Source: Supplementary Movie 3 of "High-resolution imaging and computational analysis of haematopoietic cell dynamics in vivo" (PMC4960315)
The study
The authors use confocal microscopy to film the bone marrow of the calvarium (skull) in living, anaesthetised mice, and build software to track single haematopoietic cells and measure where they are relative to blood vessels and bone surface.

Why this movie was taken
It is part of the basic demonstration of the real-time imaging method. Lineage-negative (Lin-) haematopoietic progenitor cells expressing GFP from an actin promoter (green) were transplanted through the retro-orbital sinus into recipient mice that express dsRed from a ubiquitous promoter (red), which backlights the marrow microenvironment. Recipients of Lin- cells were imaged 1 to 12 h after transfer. Single panel; a white arrow marks the cell of interest. The printed clock (hours:minutes:seconds) runs from 00:00:00 to 00:25:02, with frames about 10.3 s apart. Scale bar 80 µm. No separate vessel or bone label is mentioned for this movie.

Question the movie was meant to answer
Can a single transplanted cell be followed over time in living marrow at this resolution, and what does the marked cell do during the recording?

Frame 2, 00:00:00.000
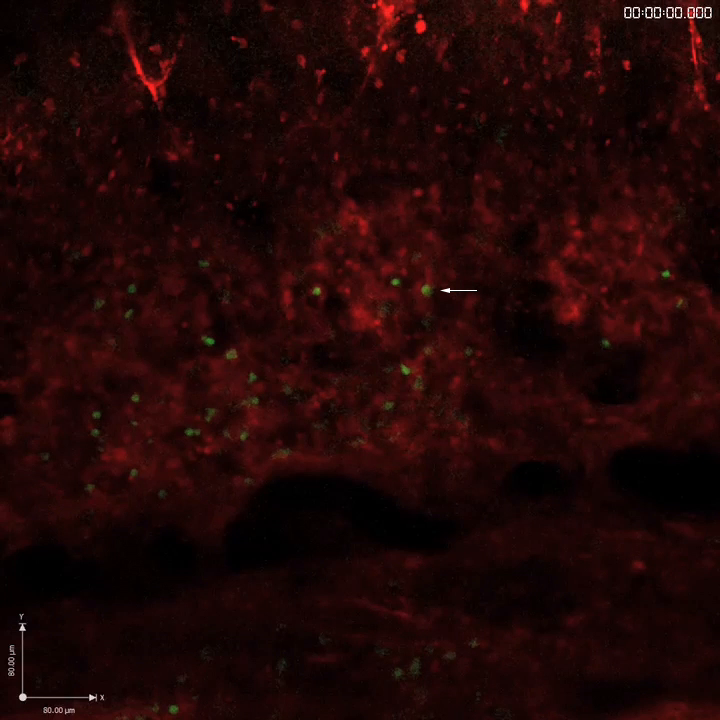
Haematopoietic progenitors transplanted into the blood have already reached the skull marrow, and the question is whether one of them can be followed as it settles in or explores this tissue. From other work, circulating progenitors slow on the endothelium of marrow sinusoids through selectins and VLA-4/VCAM-1, then follow CXCL12 through CXCR4 across the vessel wall into the stroma, where they may lodge, crawl or leave again.

Here the donor Lin- cells, marked by actin-promoter GFP, are scattered singly or in small groups, mostly in the dsRed-rich, densely cellular marrow. They are compact bodies roughly 10 µm across, as expected for small progenitors, and the weaker ones probably lie partly out of the focal plane. The host dsRed cells form the surrounding tissue. The sparse, separate dsRed cells in a dim matrix at one edge of the field could be osteocytes in bone, and the bright branched strands there may be vessel-associated. The large dark spaces could be bone or vessel lumens; without a specific label I cannot decide.

The arrowed cell is rounded, without an obvious protrusion, beside a bright host-cell patch. One frame cannot tell whether it is arrested, adherent or about to migrate, nor whether it has left the vessel.

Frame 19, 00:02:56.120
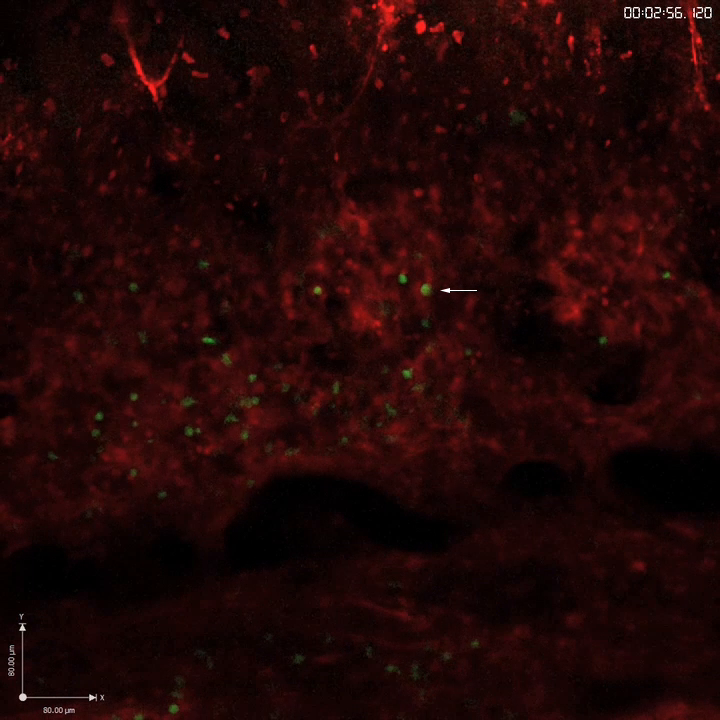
The arrowed progenitor is holding its place while a donor cell beside it crawls. Over about three minutes the arrowed cell stays round at the same spot against steady host landmarks. Adhesion to endothelium or stroma would explain this, but neither its receptors nor the vessel wall is labelled. Its slightly larger, brighter GFP profile could simply mean that more of it lies in the focal plane.

The neighbour advances gradually, by roughly 8-9 µm or near 3 µm/min, and narrows the gap between them. That is plausible for actin-driven amoeboid crawling and far too slow for free blood flow. Another donor cell keeps its place but draws out lengthwise, probably reorganising its cortex, while a few fade, perhaps moving in depth.

My osteocyte guess needs narrowing: the larger dsRed cells around the bright strands change position, so they are probably motile host leukocytes, while the small spindle-shaped cells stay fixed, as osteocytes would.

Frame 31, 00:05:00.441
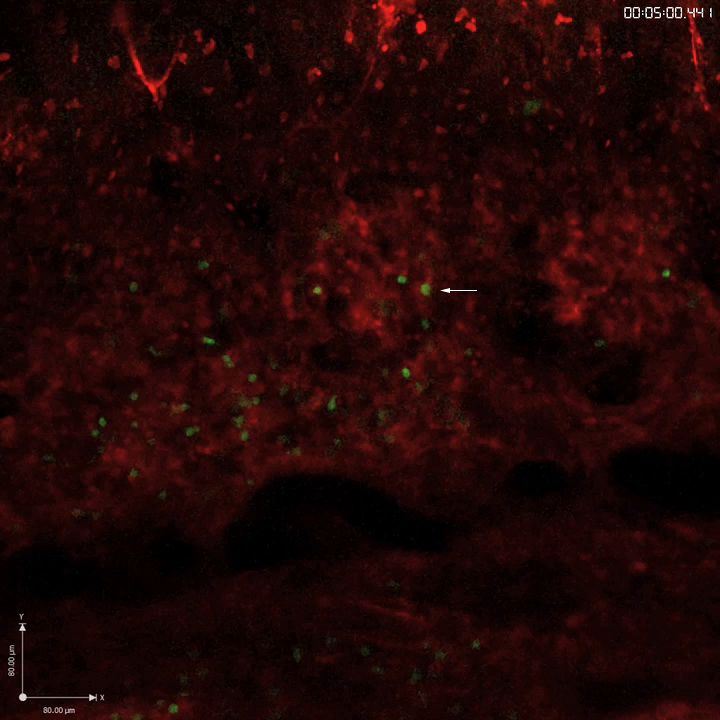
The arrowed progenitor remains arrested into the sixth minute, and its formerly crawling neighbour has now nearly stopped too. Their centres stay about 26 µm apart, so they have not made contact, and nothing suggests that the neighbour was drawn to the arrowed cell. Stop-and-go movement is common in crawling leukocytes as actin protrusion and adhesion alternate; here the pause could also reflect firmer attachment, which is unlabelled.

Other donor cells are moving while the host landmarks hold still. One faint, irregular cell advances steadily by about 20 µm, near 9 µm/min, and another GFP-positive cell among the motile host leukocytes covers a similar distance. This argues for active crawling by individual cells rather than tissue drift. The elongated donor cell keeps its shape and place, so stretching alone does not mean travel. Another cell dims gradually until it is lost, probably moving out of the focal plane rather than dying.

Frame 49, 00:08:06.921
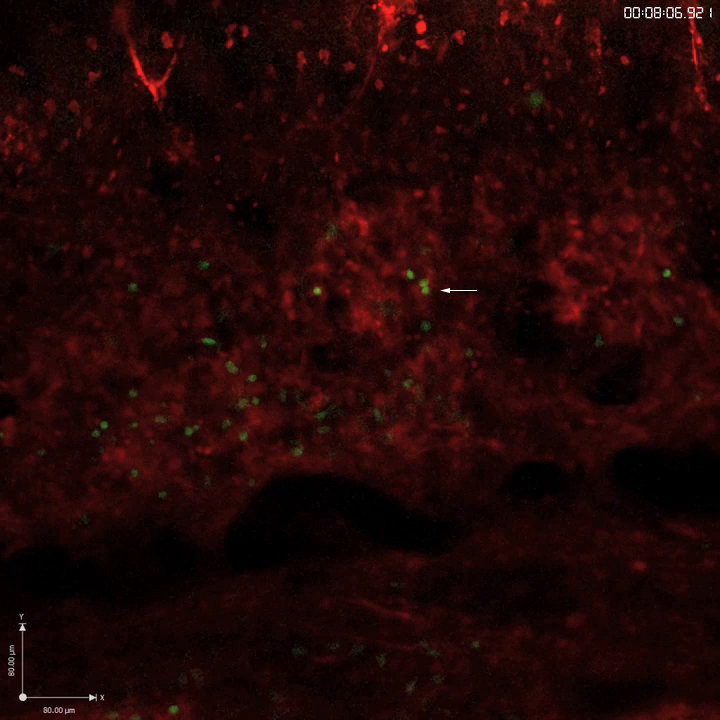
The arrowed progenitor is very probably dividing in place. From about 6:00 it lengthens, from roughly 14 to 19 µm by 6:25, a waist appears near 7:05, and by 7:45 it is two equal, touching GFP-positive lobes with centres about 8 µm apart. Each lobe is smaller than the mother, and total GFP stays within about 10% of its value as the waist forms, so the cytoplasm is shared out rather than a second cell being added. Spindle elongation followed by a contracting actomyosin ring would produce this sequence at this speed. Neither DNA nor the spindle is labelled, so two abutting cells or one cell pinching through a gap is not formally excluded; separation of the lobes would settle it further.

The neighbour did not supply the second lobe: it is still a distinct cell, crawling again by some 10 µm. In hindsight, the arrowed cell's rounded, slightly enlarged profile beforehand fits mitotic rounding better than focus alone.

Elsewhere, the faint crawler approaches the stationary elongated cell, then fades. Lower in the marrow, another bright donor cell drops to about half its signal while shifting some 10 µm. Both probably moved in depth.

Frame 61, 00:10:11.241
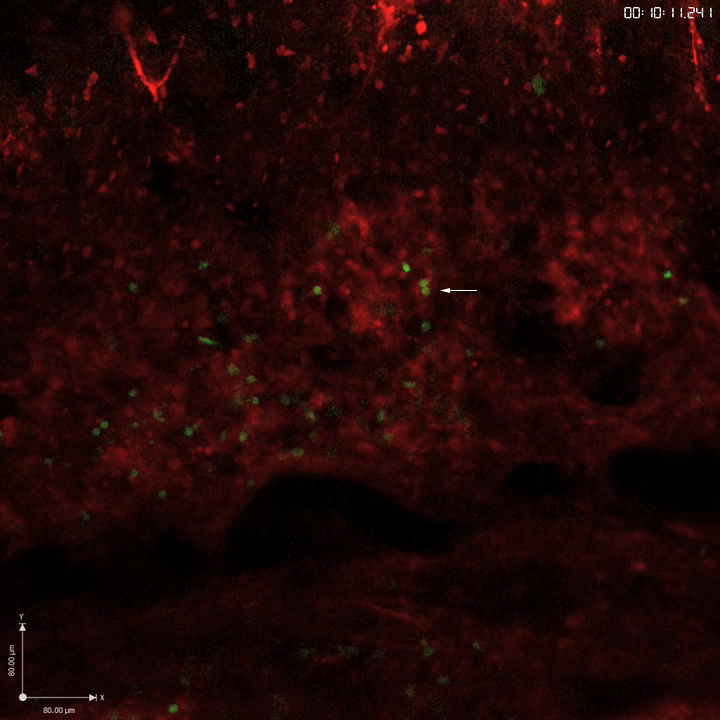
The arrowed progenitor has probably reached late cytokinesis, with its two halves still held side by side. The two GFP-positive lobes persist for another two minutes, still touching, about 8-9 µm apart and in the same place. A single cell squeezing through a gap would usually have moved on by now, so this modestly favours division, although two adjacent donor cells remain possible. In other animal cells, daughters stay linked by a midbody bridge well after furrowing; that bridge cannot be resolved here.

The neighbour now crawls away, widening its gap to the pair from roughly 21 to 29 µm, which further weakens the idea that it was attracted.

Motility stays cell-specific. A faint donor cell approaches the elongated one at about 6 µm/min, and the large GFP-positive cell among the motile host leukocytes covers some 17 µm. The elongated cell and many others stay put, so local adhesion or each cell's own state, rather than tissue movement, probably determines who travels.

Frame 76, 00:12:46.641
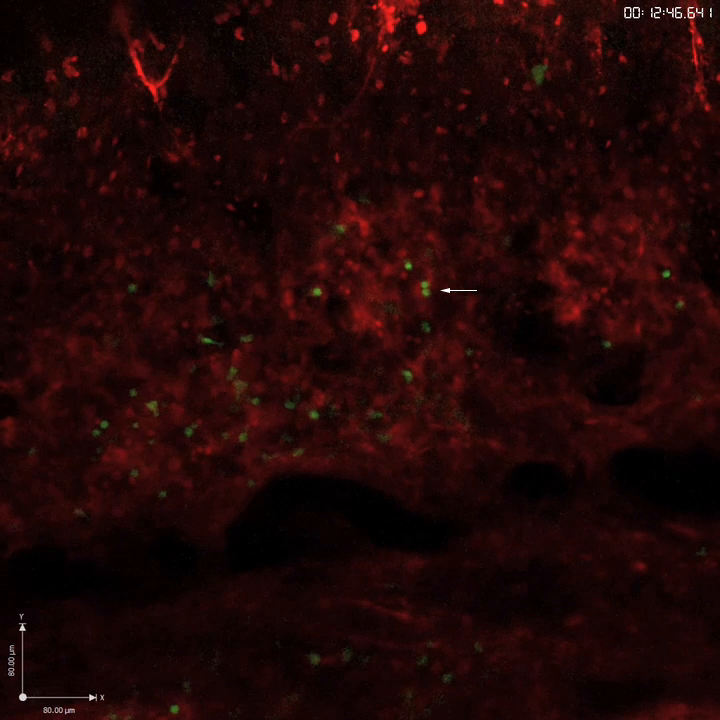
The arrowed progenitor's probable daughters are staying together where they formed. The two GFP-positive lobes remain distinct, about 8-9 µm apart, and have not moved. They have now been paired for some six minutes, which makes a lone cell squeezing through a gap less likely; two abutting donor cells are still possible. Lingering beside one another would fit a persisting midbody, or daughters still adhering to the same stroma, but neither is visible. The former crawler has nearly paused again, about 30 µm from the pair.

Motility is switching on within individual cells. One compact donor cell near the elongated one barely moves for the first minute and a half, then stretches along its path and covers roughly 10 µm in the last minute. Front-rear actin polarisation is the probable cause. The elongated cell now has a broad end and a tapered tail, yet hardly travels, so polarity alone does not free it from adhesion. Larger dsRed cells keep changing position around the bright strands, consistent with motile host leukocytes.

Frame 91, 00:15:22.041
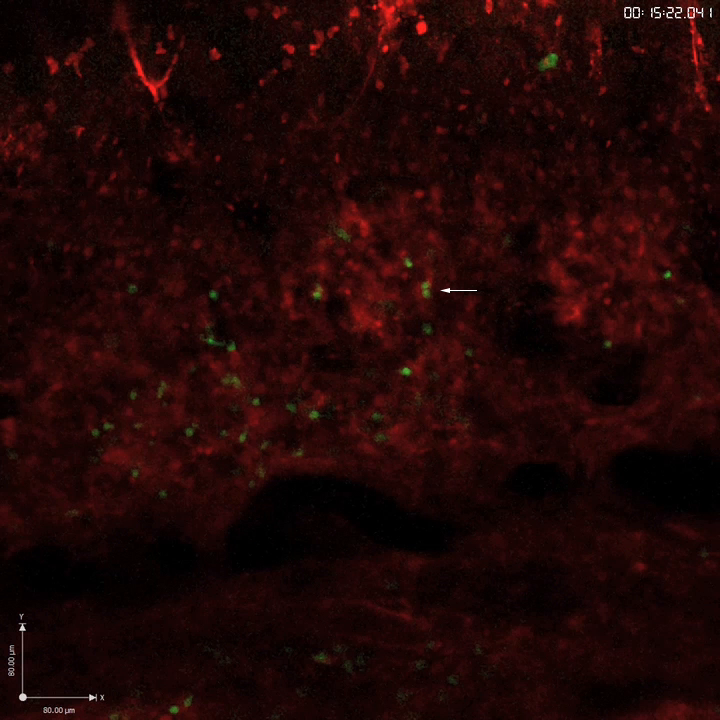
The arrowed progenitor's daughters still sit side by side, now about eight minutes after the waist first appeared. Their centres remain about 8 µm apart and the cleft persists. The pair has crept together by only a micrometre or so, and its GFP has dimmed by roughly a tenth, most likely a small change in depth. Sisters keeping such close company fits a persisting bridge or shared adhesion; in HeLa cells the final membrane cut comes hours after furrowing (PMC10908825). The former crawler still barely moves.

Near the elongated cell, donor cells are converging in different ways. One advances gradually by some 16 µm, about 6 µm/min, and becomes compact. A second hardly moves at first, then stretches and covers much of its roughly 18 µm around the fourteenth minute, ending close against the elongated cell's tip. That cell's body stays anchored while thin processes from both sides narrow the gap, although contact cannot be resolved. A third, fainter donor cell moves some 15 µm along the edge of the small dark space and comes to lie against the elongated cell's broad end.

All of them border this space, perhaps a vessel lumen whose wall they follow, though this is a guess.

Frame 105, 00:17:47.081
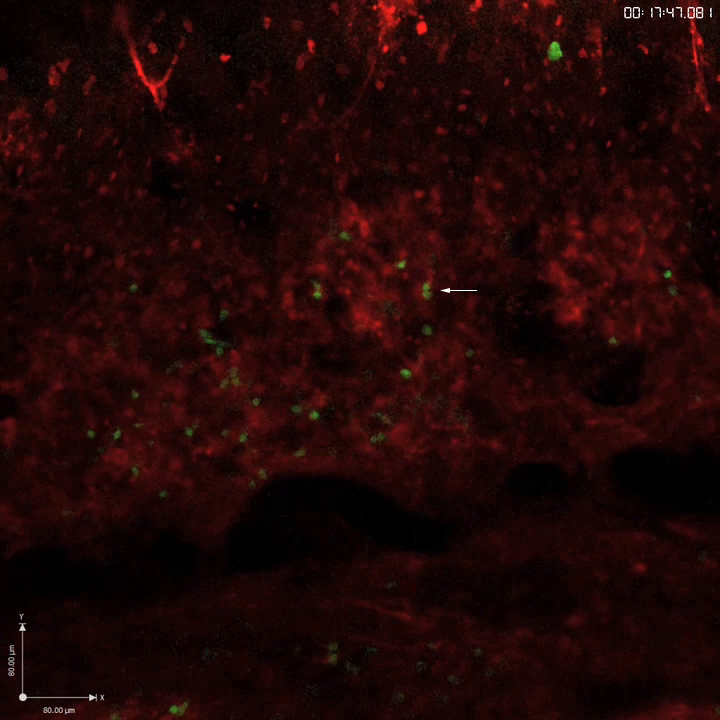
The arrowed progenitor's daughters are still together, almost eleven minutes after the waist formed. The two GFP-positive lobes remain about 8 µm apart at nearly the same place, with little change in brightness. Another donor profile in the same dense patch has also become two-lobed, but in a different way: over the last four minutes a fainter lobe has grown beside a body that kept its own brightness, and total GFP has risen by more than a third. That is what a second cell or a protrusion coming into focus would do, whereas the arrowed cell split into equal lobes without gaining GFP. The comparison favours division for the arrowed cell.

Migration concentrates around the elongated cell. One compact donor cell advances steadily by about 24 µm, near 10 µm/min, along the small dark space toward it. The earlier newcomer at its tip shifts some 12-14 µm along its flank, crawling beside or over the thin process. The faint cell from the dark space now forms a distinct lobe on the broad end. This convergence could reflect a shared path or a local chemokine cue; cell-cell attraction is not shown.

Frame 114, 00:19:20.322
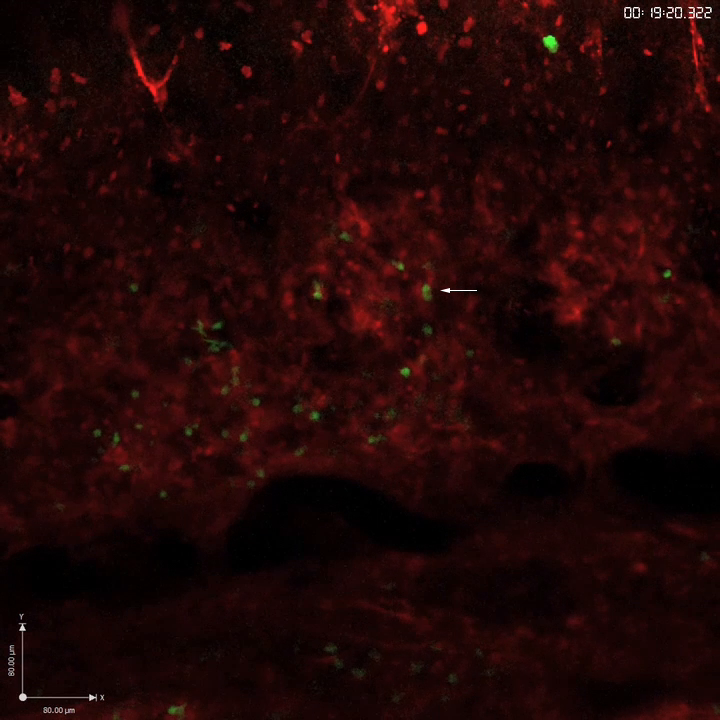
The arrowed progenitor's daughters still share their site about twelve minutes after the waist formed, but they no longer look equal. Their centres remain about 8 µm apart, so they have not merged back into one cell. The boundary blurs because one daughter dims to about three quarters of its sister's GFP, as it would if it were sinking slightly out of the focal plane. That is a first sign that the two are beginning to behave independently, and it gives no support to failed cytokinesis.

Around the elongated donor cell, the incoming crawler continues by roughly 15 µm, near 10 µm/min, and stretches from a compact body into an oblong one. The donor cell that lay on the elongated cell's broad end now backs away from it by about 10 µm and becomes forked, with thin processes that are probably actin-driven protrusions probing stroma or vessel wall. The newcomer on the other flank overlaps the elongated cell's slender body, so their outlines begin to merge. Whether membranes touch cannot be resolved.

The large GFP-positive cell among the motile host leukocytes shifts about 10 µm, while the fixed host landmarks hold still.

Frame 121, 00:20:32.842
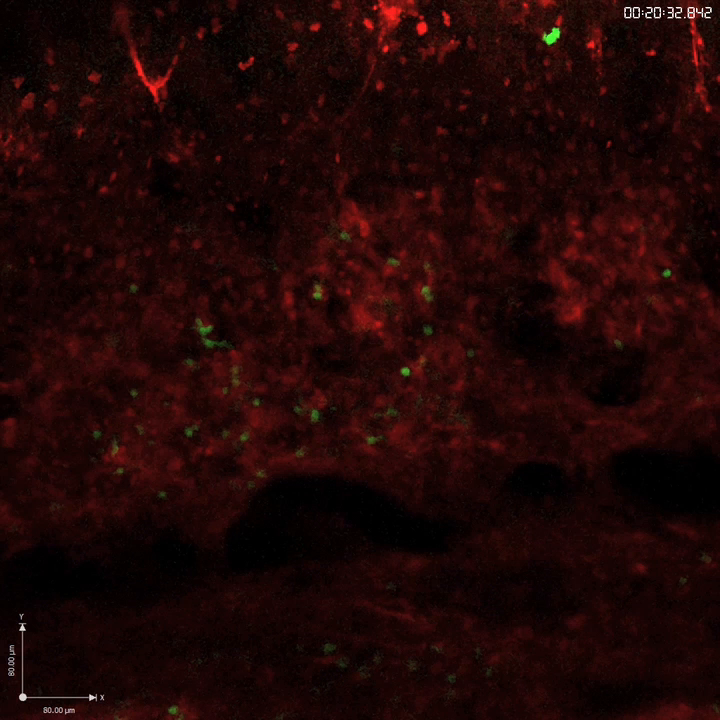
The arrowed progenitor's daughters are starting to part. The arrow is gone, but the pair is still recognisable at its site: one daughter stays round beside the bright host patch, while the other swings to an oblique position and dims to about 60% of its sister's GFP. Their centres are now nearly 9 µm apart. Both a small lateral shift and movement in depth probably contribute.

The incoming donor cell now lies against the forked cell that had backed away from the elongated one. Its GFP-positive body advances by another 10-13 µm, again near 10 µm/min, until the two read as one brighter, thicker profile. That is probably two cells pressed together or overlapping in depth; fusion is very unlikely, and membranes are not labelled. Below them, the earlier newcomer overlaps the elongated cell and makes its near end look broad, while a thin tail extends beyond. Four donor cells thus occupy one small site. A shared path or local adhesive site would explain the gathering as well as attraction between cells.

The large GFP-positive cell among the host leukocytes crawls about 9 µm and lengthens, while fixed host landmarks stay put.

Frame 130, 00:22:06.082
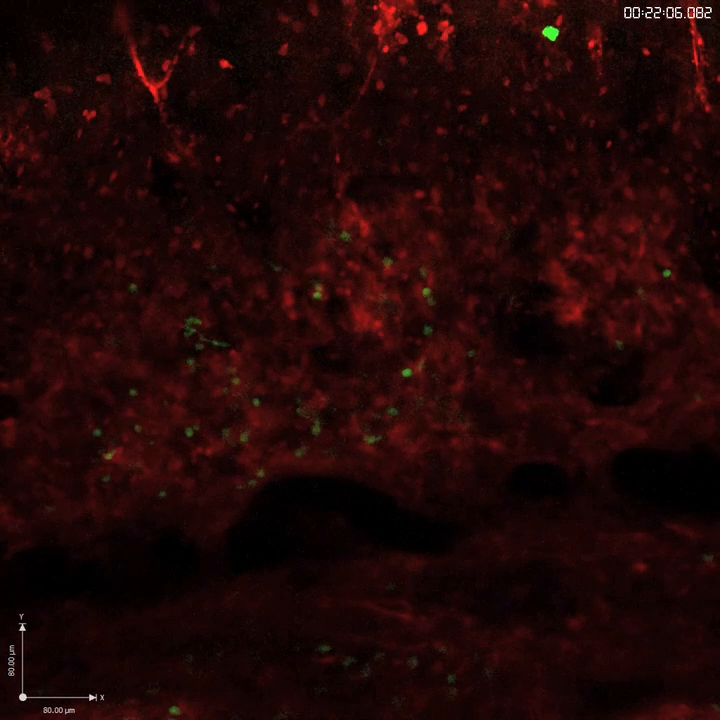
The arrowed progenitor's daughters are separating. One remains a compact, bright, round cell at the mother's site; the other slides obliquely away toward a darker, host-cell-poor area, widening the distance between centres from about 9 to 11 µm and dimming to about a third of its sister's GFP. The departing daughter is probably leaving the focal plane as well as moving sideways. The remaining profile is now clearly smaller than the mother was, as expected for one of two daughters, which strengthens the case for division. A thin bridge between them could persist unseen.

The gathering of donor cells also loosens. The thick GFP profile slides away from the elongated cell by some 11-14 µm, near 8-9 µm/min, and opens into an uneven, lobed outline. By about 21:25 the lower profile resolves into a dim, compact body and a separate slender one. The compact body is probably the earlier newcomer, which had crawled along the elongated cell from tip to tip, and the slender body the elongated cell itself. This fits cells passing over a shared path and argues against fusion.

A dsRed cell near the bright branched strands crawls about 20 µm, near 13 µm/min, lengthening and then becoming compact and forked, typical of amoeboid leukocytes. The large GFP-positive cell nearly pauses and rounds up.

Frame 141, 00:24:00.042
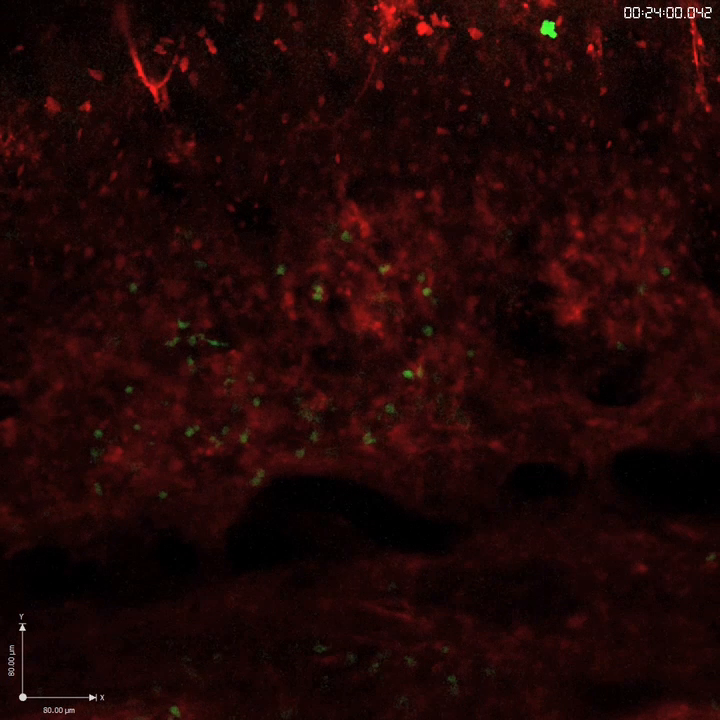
The arrowed progenitor's daughters are now clearly apart. One stays round at the mother's site. The other, dimmed to roughly a fifth of its sister's GFP, lies about 13 µm away and a dark gap has opened between them. The move is slow, near 1-2 µm/min in the plane, and the fading suggests that this daughter is also changing depth. A different, faint donor cell approaches the staying daughter from the opposite side, closing to about 16 µm; it was a separate cell all along and is not a daughter.

The gathered donor cells are dispersing by individual crawling. The thick, lobed GFP profile above the elongated cell resolves into two bodies by about 22:50, and their gap then widens from roughly 16 to 24 µm. One advances obliquely away by some 15 µm in just over a minute, while the other shifts about 10 µm. Two cells had merged into that profile, so this is best read as them coming apart again, which further opposes fusion and needs no division. The compact body beside the slender, elongated cell grows sharper.

The large GFP-positive cell moves only about 5 µm but changes from rounded to cloverleaf-shaped, probably by extending several competing protrusions without a dominant front. A faint donor cell sharpens almost in place, probably entering focus.

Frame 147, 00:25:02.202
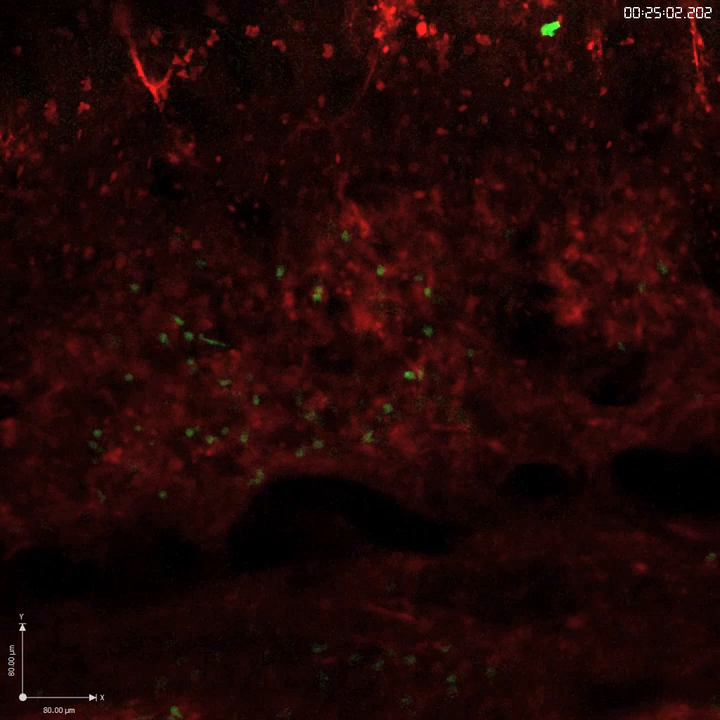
The arrowed progenitor's two daughters end the recording with different behaviour. One remains a compact cell about 8-9 µm across, within a micrometre or two of where its mother started. The other has moved about 14-15 µm away and is almost lost from view, probably because it is leaving the focal plane. The ordered sequence of rounding, elongation, furrowing, paired daughters and slow parting makes division very probable, although DNA was not labelled. The faint donor cell on the opposite side, some 17 µm from the staying daughter, came from elsewhere.

The other donor cells are still dispersing. The outermost member of the former gathering crawls outward by about 10 µm, widening its gap to the compact body beside the slender cell to nearly 30 µm, while another member shifts some 7 µm. That compact body also moves away from the slender cell, so they are best read as two cells.

A lone donor cell nearby moves about 13 µm, mostly in the first 20-30 seconds, then stops: another burst-and-pause crawler. The large GFP-positive cell barely travels but changes from cloverleaf to elongated, as though one axis has begun to win over its competing protrusions.

